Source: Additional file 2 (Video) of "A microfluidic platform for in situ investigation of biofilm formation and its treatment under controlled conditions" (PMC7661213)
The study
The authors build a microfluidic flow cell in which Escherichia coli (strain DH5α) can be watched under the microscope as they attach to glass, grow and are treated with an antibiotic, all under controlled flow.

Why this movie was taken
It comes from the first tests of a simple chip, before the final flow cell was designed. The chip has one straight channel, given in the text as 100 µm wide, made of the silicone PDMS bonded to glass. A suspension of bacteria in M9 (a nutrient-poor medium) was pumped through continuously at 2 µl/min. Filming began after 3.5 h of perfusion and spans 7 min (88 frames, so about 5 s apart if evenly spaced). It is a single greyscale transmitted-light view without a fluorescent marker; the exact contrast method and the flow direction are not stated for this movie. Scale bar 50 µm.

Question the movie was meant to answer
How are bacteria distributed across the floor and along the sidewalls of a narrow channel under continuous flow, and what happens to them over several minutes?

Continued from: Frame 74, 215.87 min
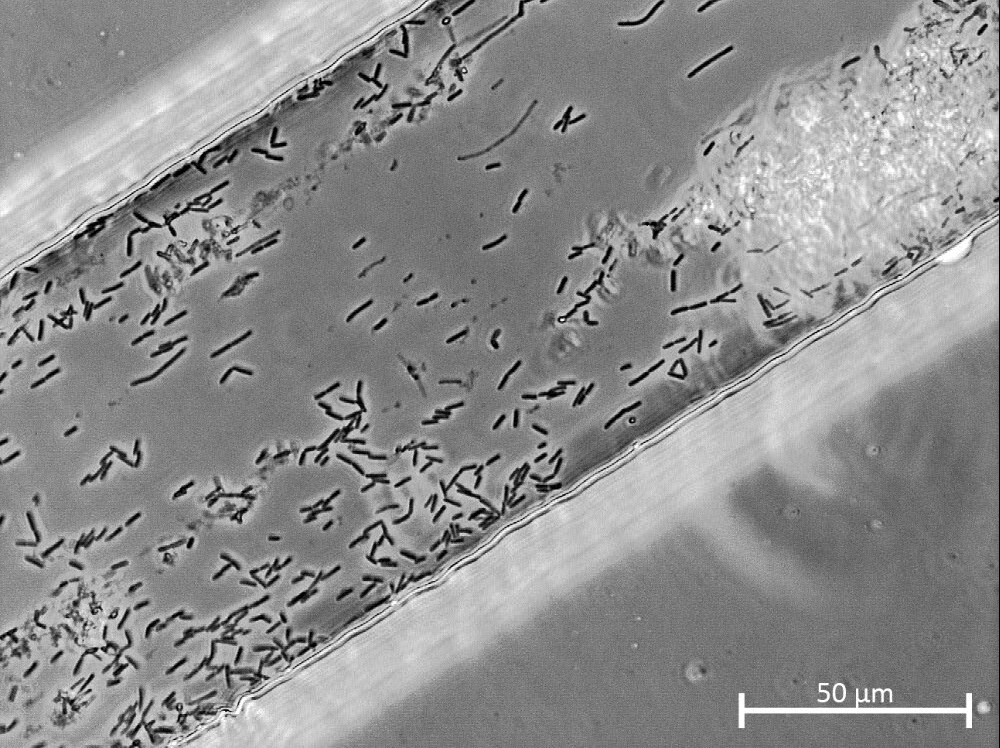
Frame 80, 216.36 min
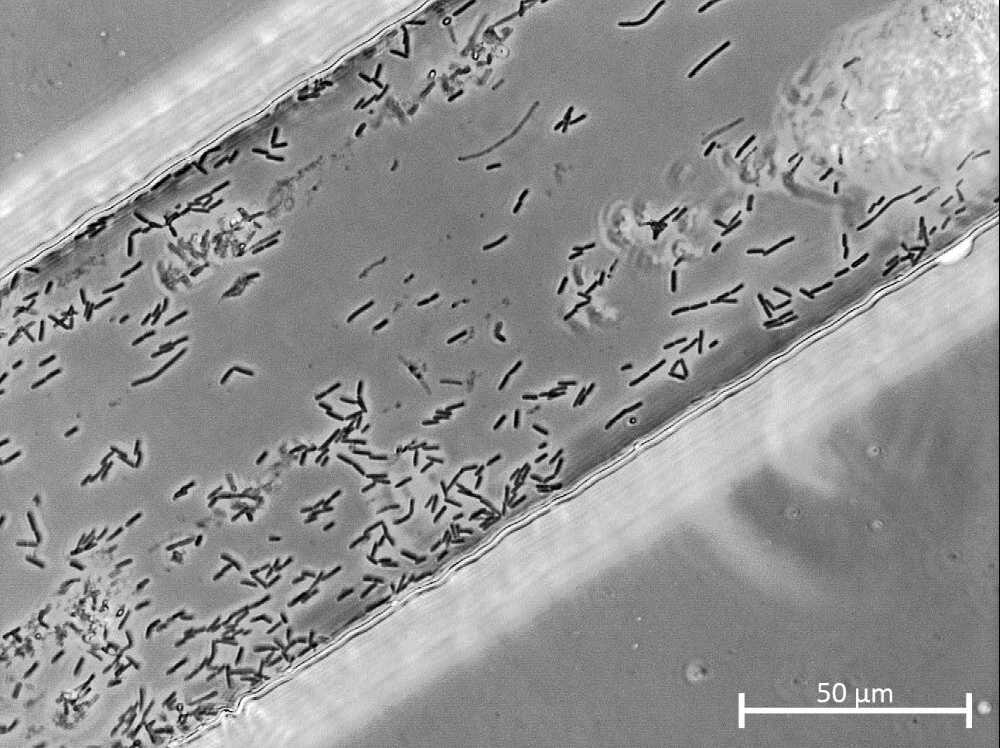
The sidewall aggregate slips again and now peels away from much of the floor beside its wall. After about 15 s of slow creep, its rear moves roughly 25 to 30 µm downstream in the next 15 s, spread over successive steps rather than one jump. The tapered wedge pulls out of its snag and rounds into a blunt lobe, suggesting that cohesion inside the core outlasted the weaker tail. Blurred clumps remain around the snagging rods, so the tail appears to have partly torn free, while a thin curved band, possibly stretched cells or polymer, runs from the core toward rods near the wall. A bent rod, the V-shaped group, a row beside the wall and the branched group at the old trailing edge are exposed in place, so the underlying layer resists the drag.

Other sites yield in the same steps. In the first 5 s the opposite wall's clusters shift downstream and a long mid-channel rod is lost, while the aggregate quickens slightly. As the main slip begins, those clusters jump again by several micrometres, their long strand swings out of line, upstream clumps move, and the rod that had recently landed in mid-channel goes. Such synchrony makes a brief rise in flow more likely than purely local yielding, unless these frames are unevenly spaced. Most other mid-channel rods hold.

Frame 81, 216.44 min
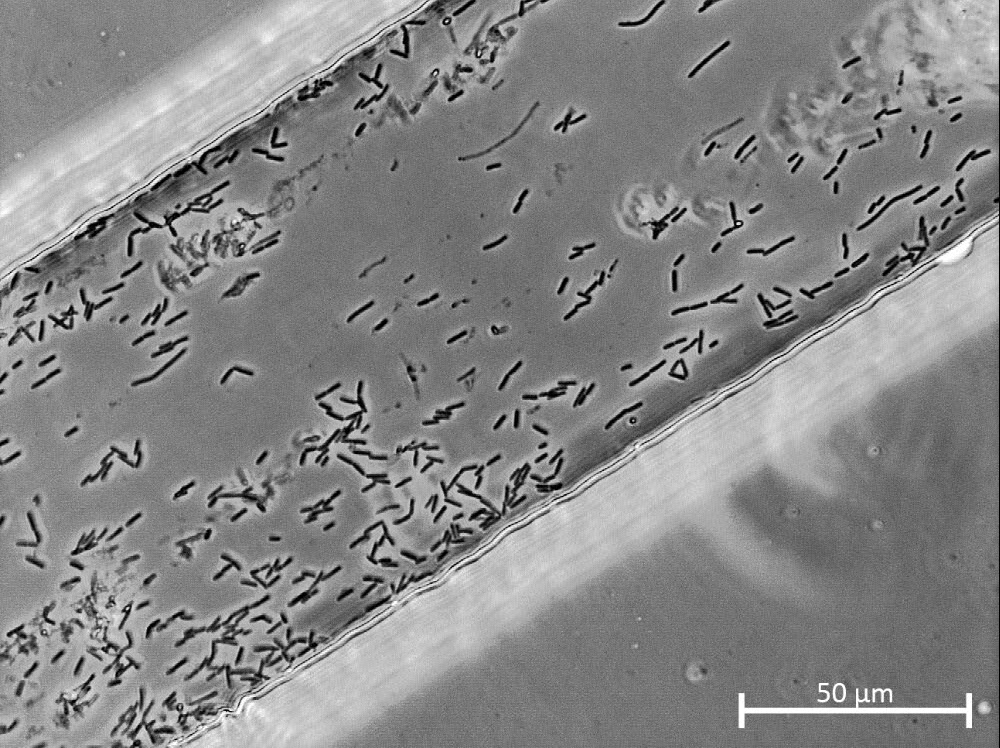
The sidewall aggregate slips again, in its fastest move so far: in about 5 s its dense core withdraws roughly 30 µm downstream, baring a similar width of floor on its wall side. The curved band linking it to the wall-side rods disappears, so that connection, if it was stretched cells or polymer, has failed or been pulled away. A thinner, blurred fringe trails the core, reaching back to about where the core's rear had been; it may be torn from it or be clumps freed from the snag.

Newly uncovered rods are sharp, and those already visible through the edge keep their places, so the mass again shears off above a firmly held layer. Around the snagging rods, several blurred clumps clear but one remains, showing unequal holds.

Two cells elsewhere become ring-like, one in mid-channel and one in a branched group, probably tipped on end around a single attachment. Loose cells moving at several sites, including upstream along the same wall, permit a brief flow rise, though the opposite wall changes far less than in the preceding slip. Whether the core has detached is unclear, since much of it lies outside the view.

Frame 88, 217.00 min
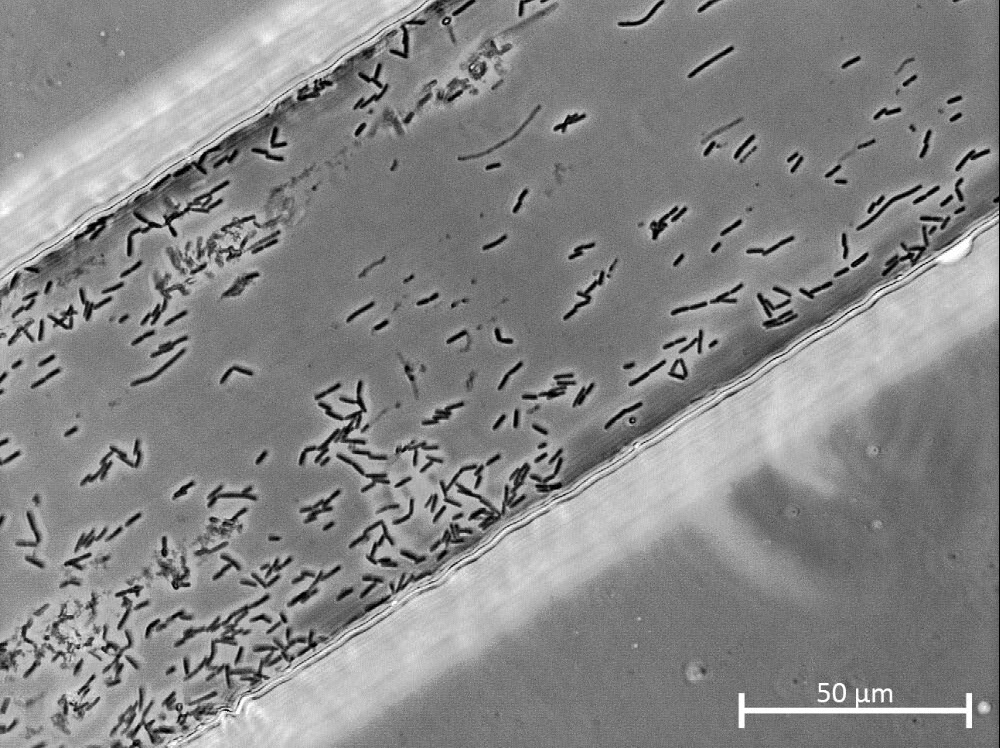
The sidewall aggregate has now left the view completely. Its remaining core, the blurred fringe and the clumps caught around the snagging rods all vanish within one step of about 5 s. Most rods beneath keep their places, so the layer gripping the glass outlasts the stacked cells above it. The hold is not absolute: the branched group loses its ring-like cell and attached arm, and the end-to-end pair nearer the wall loses one rod.

In the same step, the opposite wall's cluster stretches into a strand, loose upstream clumps rearrange and the X-shaped group closes. This repeats the synchrony seen as the last slip began at 216.2 min, so a brief flow disturbance again fits better than purely local yielding, unless frames are unevenly spaced. The mid-channel ring-like cell now lies as a bent rod, supporting tipping around an attachment.

The next 30 s are almost still, with no comparable aggregate regrowing. Only a faint cell appears late among the exposed rods, perhaps newly snagged. Sloughing thus removes in seconds what took much longer to gather, but leaves attached cells that could seed regrowth.

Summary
E. coli in this channel form two layers that hold differently: rods gripping the glass, and loosely bound cells stacked above them. At 210.00 min, glass-bound rods are sparse in mid-channel and denser toward both sides, and a large aggregate lies along one sidewall. From 210.0 to 212.8 min its core creeps along the channel at about 5 µm per minute, probably dragged downstream, while a clump behind catches up with it. It slips abruptly at about 213.0 min, slips and tears between 213.6 and 214.3 min, returns to creep, and slips again from 216.2 min, by about 30 µm in the last 5 s before 216.44 min. At about 216.5 min the remainder leaves the view in one step, and no comparable aggregate gathers by 217.00 min. Most rods beneath keep their places, although some pivot, arrive or detach, mostly during slips. Creep broken by slips is what a cohesive mass with weak contacts would show; Pseudomonas flocs stuck in a microchannel also stretch elastically, then creep (PMC4538384). Transport, capture and sloughing dominate over these minutes. Growth in M9 is too slow to explain the changes: in the study's own M9 movie, single rods still formed only small clusters after 19 h.

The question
The movie answers this partly. Bacteria are unevenly distributed: single rods are sparse in mid-channel and commoner toward the sides, with the one large aggregate against one sidewall (210.00 min). Over minutes the stacked cells move and slough (212.66, 213.94, 216.44 min), while most glass-bound rods stay (217.00 min). The distribution is clear for this field, and so is the loss. The cause is not: lower drag near walls fits, but flow was not measured, and the two sides differ greatly. Cells on both sides and in mid-channel shift together at 216.20 and 216.52 min, so brief flow rises probably helped, but uneven frame spacing could mimic this. One field in one focal plane cannot show cells on the vertical PDMS faces, how the aggregate formed, or whether it reattached downstream.

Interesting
1. Loose clumps on the opposite side form a string parallel to the wall and roughly 15–20 µm inside it, which slips and re-catches (213.14, 215.95, 216.20, 216.52 min), mostly as the main aggregate moves. They could be joined by a polymer streamer. Low confidence; stain polysaccharide and extracellular DNA, image in three dimensions, and test DNase.

2. The floor bared downstream carries about half the rod cover of the floor upstream (217.00 min). The aggregate may have shielded glass from new cells or scraped some off, and slow flow alone may not set attachment. The sparseness is clear, its cause uncertain, because some densely covered floor also lay beneath the aggregate at 210.00 min; follow capture before, during and after aggregate passage with tracer beads and labelled cells.

3. A mid-channel rod group opens into an X at 214.02 min and closes at 216.52 min without leaving, each time during a slip. Two bent cells tip on end and lie down again in place (213.06 and 213.22 min; 216.44 and 216.52 min). Partial, pivoting attachments could let cells survive brief drag. Pivoting is fairly sure, its mechanism unknown; compare fimbriae and curli mutants under stepped flow with pressure logging.

